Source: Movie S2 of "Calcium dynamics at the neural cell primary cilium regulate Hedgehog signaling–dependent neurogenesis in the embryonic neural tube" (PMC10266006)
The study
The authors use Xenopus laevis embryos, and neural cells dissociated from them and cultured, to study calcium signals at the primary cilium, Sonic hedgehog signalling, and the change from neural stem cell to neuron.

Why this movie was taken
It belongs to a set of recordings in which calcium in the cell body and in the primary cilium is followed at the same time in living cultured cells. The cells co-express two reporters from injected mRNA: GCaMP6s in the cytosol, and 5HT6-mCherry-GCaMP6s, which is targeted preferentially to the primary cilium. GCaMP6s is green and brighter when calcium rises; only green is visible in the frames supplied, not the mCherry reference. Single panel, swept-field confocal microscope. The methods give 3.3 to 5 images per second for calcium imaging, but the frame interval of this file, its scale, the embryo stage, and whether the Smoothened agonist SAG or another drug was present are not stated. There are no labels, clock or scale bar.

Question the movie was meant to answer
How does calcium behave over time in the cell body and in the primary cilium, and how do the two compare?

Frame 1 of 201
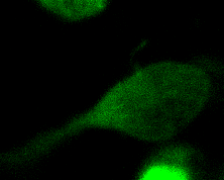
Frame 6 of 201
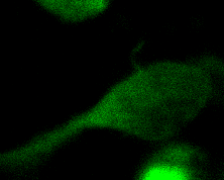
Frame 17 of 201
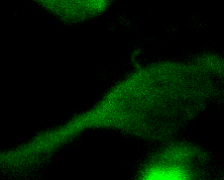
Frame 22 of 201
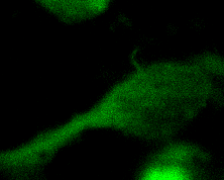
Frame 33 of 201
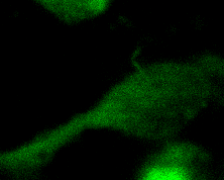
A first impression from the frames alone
The thick process may belong partly or mainly to a second cell, so the cell-body trace may mix two cells. Seen: the signal moves in two groups. The flank strip, the bulge on the process and the structure beyond the broad end rise and fall together (frames 118-126 and 155-184), while the soma interior stays flat or dims. In frames 66-75 the soma interior and broad end brighten, the process takes only a small part and the far structure stays dim. In frames 86-92 the process nearly vanishes while the soma outline stays clear. In frames 158-178 the strip runs as one path from the bulge past the neck and along the flank. Inference: a second cell's neurite may lie along the ciliated soma and supply much of the signal credited to its process. If so, a region drawn over soma plus process mixes two calcium histories, and some of the early change blamed on focus could be the two cells changing in opposite directions. Frame 103, where soma and process are both bright, is evidence against a complete separation.

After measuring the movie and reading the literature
A second cell's neurite probably overlies the ciliated cell
In this one recording, the bright streak along the edge of the ciliated nerve cell is most likely a thin fibre of a different cell lying across it, with its own calcium history, while the thick process beside it mostly follows the ciliated cell.

First, the limits: this is one cell in one recording, with no dye fill, membrane label or z-stack. That a second cell is present is an inference.

The first reader suspected that the thick process of the ciliated cell belongs to another cell. The pixels support a smaller version. The flank strip, the varicosity on the process and the structure beyond the broad end form one signal group, with three events near frames 19, 122 and 165. In two of three the soma interior is falling; the first coincides with a focus shift and proves nothing. Around frame 122 the strip brightens while the soma and process beside it both dim. The strip component survives removal of the large last event, and all 20 points sampled along the path brighten at least 1.43-fold in that event, against about 1.07-fold for the interior.

Movie S1 is the mCherry channel of the same recording. Its average image shows a faint line with a varicosity on the same path, and the match is lost when the map is shifted. mCherry stays flat while green doubles or triples, so focus and bleed-through are poor explanations. An overlying neurite of another cell is the best reading, about 85%; a compartment or returning branch of the same cell remains possible.

Some measurements cut the other way. Before frame 149 the flank correlates 0.83, and the far structure 0.38, with the soma. Two stretches of the path follow the far structure only moderately. The flank is clearly a mixture.

The stronger claim, that the process is mainly another cell's, is not supported. Its left part peaks with the soma in five of five soma events, and its lower part follows the soma (0.65) more than the strip (0.33), although it has activity of its own. The frame 86-92 dimming is shared with the soma, and the frame 1-20 change is largely focus. Still, during frames 158-178 the strip supplies about 65% of the signal in the process region, so a region including the process would mix two histories there.

Did that harm the paper? Fig. S1B seems to contain this recording (my alignment). Its cytosol trace lies between my interior and whole-soma traces, so the strip did not dominate it. Neither ciliary transient coincides with a strip event.

The paper does not mention the overlap in the passages, Fig. 1 or supplement examined. False transients from other cells' neurites, and unmixing by factorisation, are well known. What remains is a caution about one example cell.

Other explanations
1. Cortical compartment, wrapping lamella or returning branch of the same cell, about 10%. For: the strip lies within the outline at the flank, red label is often cortical, and no membrane is directly seen. Against: path continues beyond the soma, bulge/far 0.96, 2 of 3 events opposed to the soma, no spread to adjacent cytosol. A fill is needed to exclude it.
2. Thick process mainly a second (or third) cell's, about 7% (can coexist with an overlying neurite). For: it has its own component, borderline process_mid/interior correlation. Against: 5 of 5 shared events in process_left, continuous soma map into the process.
3. Focus, drift or bleed-through for the strip, about 2%. Against: flat mCherry during the event and simultaneous opposite changes in neighbouring pixels. It does explain much of frames 1-20.

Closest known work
Nearest: PMC8815790 (TUnCaT, opened): its Fig. 1 legend describes a false transient in a neuron's trace coming from a dendrite, recognised by a spatial profile not matching the neuron, and removes such signals by NMF. Same problem and logic; in vivo/simulated brain imaging, no cilium. PMC5823956 (FISSA, opened): somatic ROIs contaminated by neurites, NMF unmixing. PMC4569744 (opened): ICA separates two neuronal structures on one pixel in cultured myenteric neurons; voltage dye. PMC5871355 (abstract only). PMC10266006: source paper (opened). Left as new: only this instance, in a cilium-versus-soma example recording; one search on that combination found no report.

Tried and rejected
Process mainly a second cell's: not supported (5 of 5 shared events in process_left). Early change as two cells moving oppositely: rejected as main cause (focus). Strip as focus or bleed-through: rejected by mCherry. Strip component existing only because of one large event: rejected (found in frames 21-148). Serious corruption of the published cytosol trace: not supported. Travelling wave: half-rises within about a frame along the strip, so no direction resolvable. My earlier remark that the 65% strip share came from using two components was wrong: three components give the same (8.6% and 65.2%).

